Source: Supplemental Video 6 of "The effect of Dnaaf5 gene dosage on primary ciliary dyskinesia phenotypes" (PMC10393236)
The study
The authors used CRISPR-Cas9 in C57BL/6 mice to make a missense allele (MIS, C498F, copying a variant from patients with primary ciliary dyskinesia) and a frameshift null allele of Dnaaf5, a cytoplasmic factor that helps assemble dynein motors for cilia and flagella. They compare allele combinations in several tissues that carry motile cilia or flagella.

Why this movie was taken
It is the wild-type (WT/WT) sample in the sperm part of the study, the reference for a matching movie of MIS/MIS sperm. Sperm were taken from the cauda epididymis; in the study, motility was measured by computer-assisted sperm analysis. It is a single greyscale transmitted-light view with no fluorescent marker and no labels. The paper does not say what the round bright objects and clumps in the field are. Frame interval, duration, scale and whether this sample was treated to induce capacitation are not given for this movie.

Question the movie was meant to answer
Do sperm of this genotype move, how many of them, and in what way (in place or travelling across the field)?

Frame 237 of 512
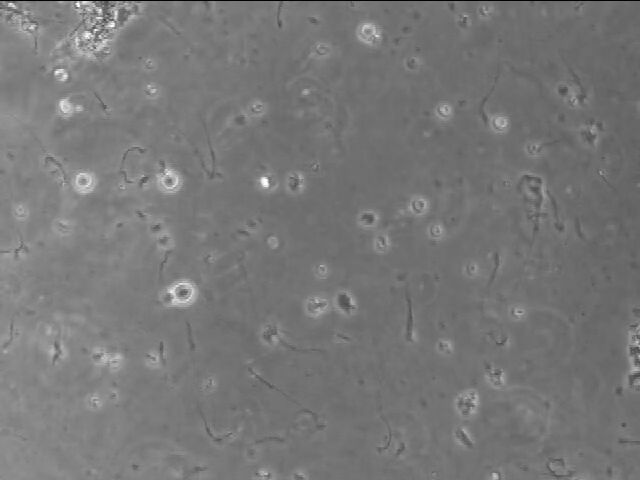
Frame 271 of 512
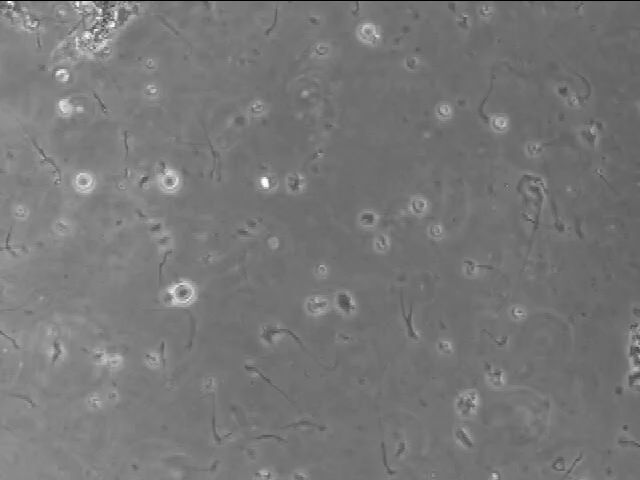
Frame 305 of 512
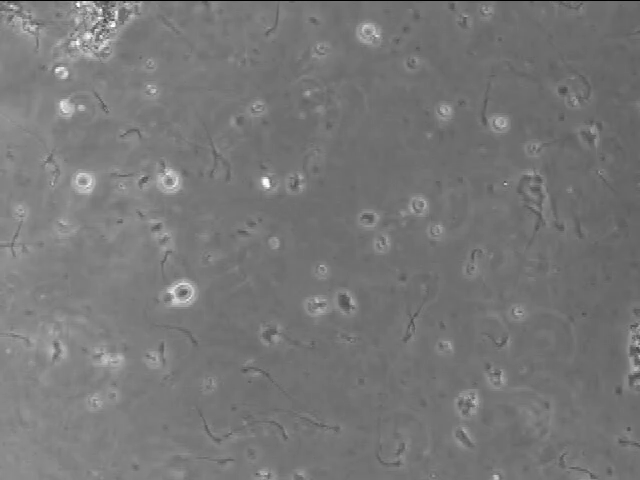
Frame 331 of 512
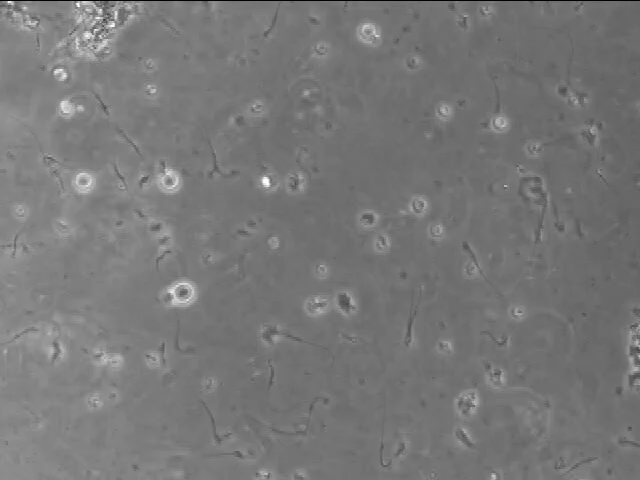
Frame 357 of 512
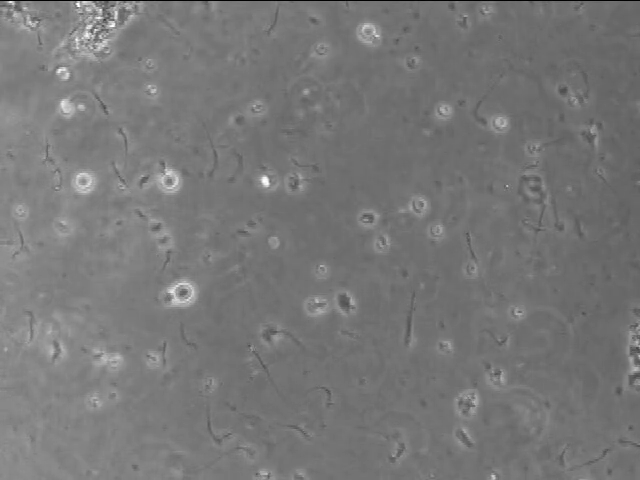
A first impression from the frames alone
The 'inactive' straight sperm slowly bends its thin end into an arc toward the bright body and creeps away, thicker end first. Frames: early on the thin part of this sperm continues the straight line of its thicker part. From about frames 234-271 a faint curved line arches from its thin end over to the lower bright body, and it stays to the end. Meanwhile the dark straight part looks shorter, and its free end lies slightly farther from its start (my rough estimate is about a tenth of a visible cell length). The notes called this cell inactive at every step, so they missed a change much slower than a beat. Inference: the distal tail may be stuck to the bright body while a weak or slow flagellum pushes the front forward, or an immotile cell may be dragged and rotated by a drifting body. The arc was present before the active neighbour arrived near frame 407, so that contact did not create it. If the arc is the tail, this sperm is tethered and slow rather than dead, which matters for any motile count in the wild-type reference.

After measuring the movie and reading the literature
"Bending sperm tail" is probably a speck's halo
In one wild-type sperm, the faint curve that seems to join it to a nearby bright body is most likely the optical ring around a small bright speck drifting towards it, so this movie does not show a slow, tethered tail.

What cannot be tested comes first: no focus series and no image of the speck alone exist, so the optical nature of the ring is inferred, and everything here concerns one sperm and one arc.

The first reader saw a motionless wild-type sperm slowly bend its thin end into an arc towards a bright body and creep away. The picture is there: late on, a faint curve joins body and sperm, the visible straight part looks shorter, and its free end has moved 8-9 px.

The curve is probably not tail. It is present from the first frames, about 18 px from the thin end. It stays 14-15 px from a small bright speck that drifts up and right, r=0.99, while the body it supposedly sticks to moves the other way. Averaged in the speck's frame the arc is sharp at the top (8.8 grey levels); in the lab or body frame it vanishes (1.1, -1.2). Most of a ring is visible around the speck in frames 301-440. The upper bright body, the only other moving bright object measured, carries its own co-moving band. Late on, when the curve looks most like a tail, its dark line keeps the ring's earlier radius over the top. Halos are a known property of phase contrast; that this movie is phase contrast is itself inferred from its look.

Several measurements go against me. The ring is uneven and almost absent below; early on only its top beats chance. The lower-right sector does not prefer the speck's frame, and a free search for the right edge follows the speck only weakly (r=0.42). A filament fixed to the speck, or a bit of tail lying on the ring late, is not excluded. I put the halo at 85%.

The creep is mostly late. The head end stays within about 2 px until frame 391, then the shaft steps by up to 9 px, with poor match quality, as the neighbour's beating reaches it. The shift exceeds that of most loose objects (95% under 4.0 px), so plain drift is not enough; pushing by the neighbour is suggested by timing only. No consistent beat was found in the shaft, but a very weak one is not excluded.

The figure, supplement pages and text passages examined do not mention it. Their automated motility scoring follows heads over 45 frames, and 44% of wild-type sperm are motile, so one inert cell is expected. Nearest paper opened: PMC5364506. Nothing is left as new except an example of a halo imitating a tail.

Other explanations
(a) Tail stuck to the bright body and a weak flagellum pushing the front forward: about 3%. For: smooth late join. Against: arc precedes contact and follows the speck, not the body; no consistent beat of its own found, transverse SD 0.23-0.66 px, but that exceeds the static bodies (0.06-0.19 px), includes tracking jumps, and was not tested on a known weak beat, so a very weak beat is not excluded.
(b) Immotile sperm with a real piece of tail lying along the ring late, dragged by bodies or neighbour: about 8%. For: late shift coincides with the neighbour, tracked loose windows nearby moved 5-6 px. Against: dark line keeps the earlier ring radius.
(c) A real filament fixed to the speck and moving with it: about 4%. For: explains the tracking equally well and the unevenness. Against: ring sectors where no filament joins, frames 301-440.
(d) Focus or depth change fading the thin end: compatible with the best explanation, untested. (e) Compression adds jumps but would not make an arc that follows the speck.

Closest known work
Nearest: PMC5364506 (opened, passages): halos are a built-in artefact of phase contrast, especially at object edges. Same: kind of artefact. Differs: not sperm, not a ring mistaken for a flagellum. Left as new: only the example. PMC11368818 (opened, passages): diffraction and out-of-focus projection mislead widefield measurements; same principle, microbes. PMC4354980 (opened, passages): mouse sperm loosely attached to surfaces or other cells, beating and able to detach; nearest to the first reader's biology, but those cells beat. PMC8159377 (opened, passages): head-tethered beating mouse sperm. PMC4440731 (opened, passages): epididymal mouse sperm sticking to glass by heads or droplets. PMC11509676, PMC10723115 (not opened; abstracts): swimmers displace passive particles.

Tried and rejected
First speck tracker slid onto the lower body, replaced by backward blob tracking. Line fits on the shaft and control filaments jumped. Threshold tip detection jumped to the halo in several blocks. One static control tracked by blob peak jumped; registration of the same body gives 0.1 px. Beat coherence between shaft and nearby beating patch gave no consistent result against static controls. Ring score in frames 21-100 passes only at top. Free search for the ring's right edge mostly failed (r=0.42). Field-wide ring count, 38 of 65 spots, too unspecific to count as matched halos. Drift of loose windows: WT/WT median 0.40 px, 95% 4.0, maximum 9.6 of 163; MIS/MIS median 0.22, 95% 1.45, maximum 4.1 of 329; windows moving over 4 px per step were dropped, so maxima are lower bounds. These put the sperm's late 8-9 px shift above typical debris, which speaks against plain drift alone.

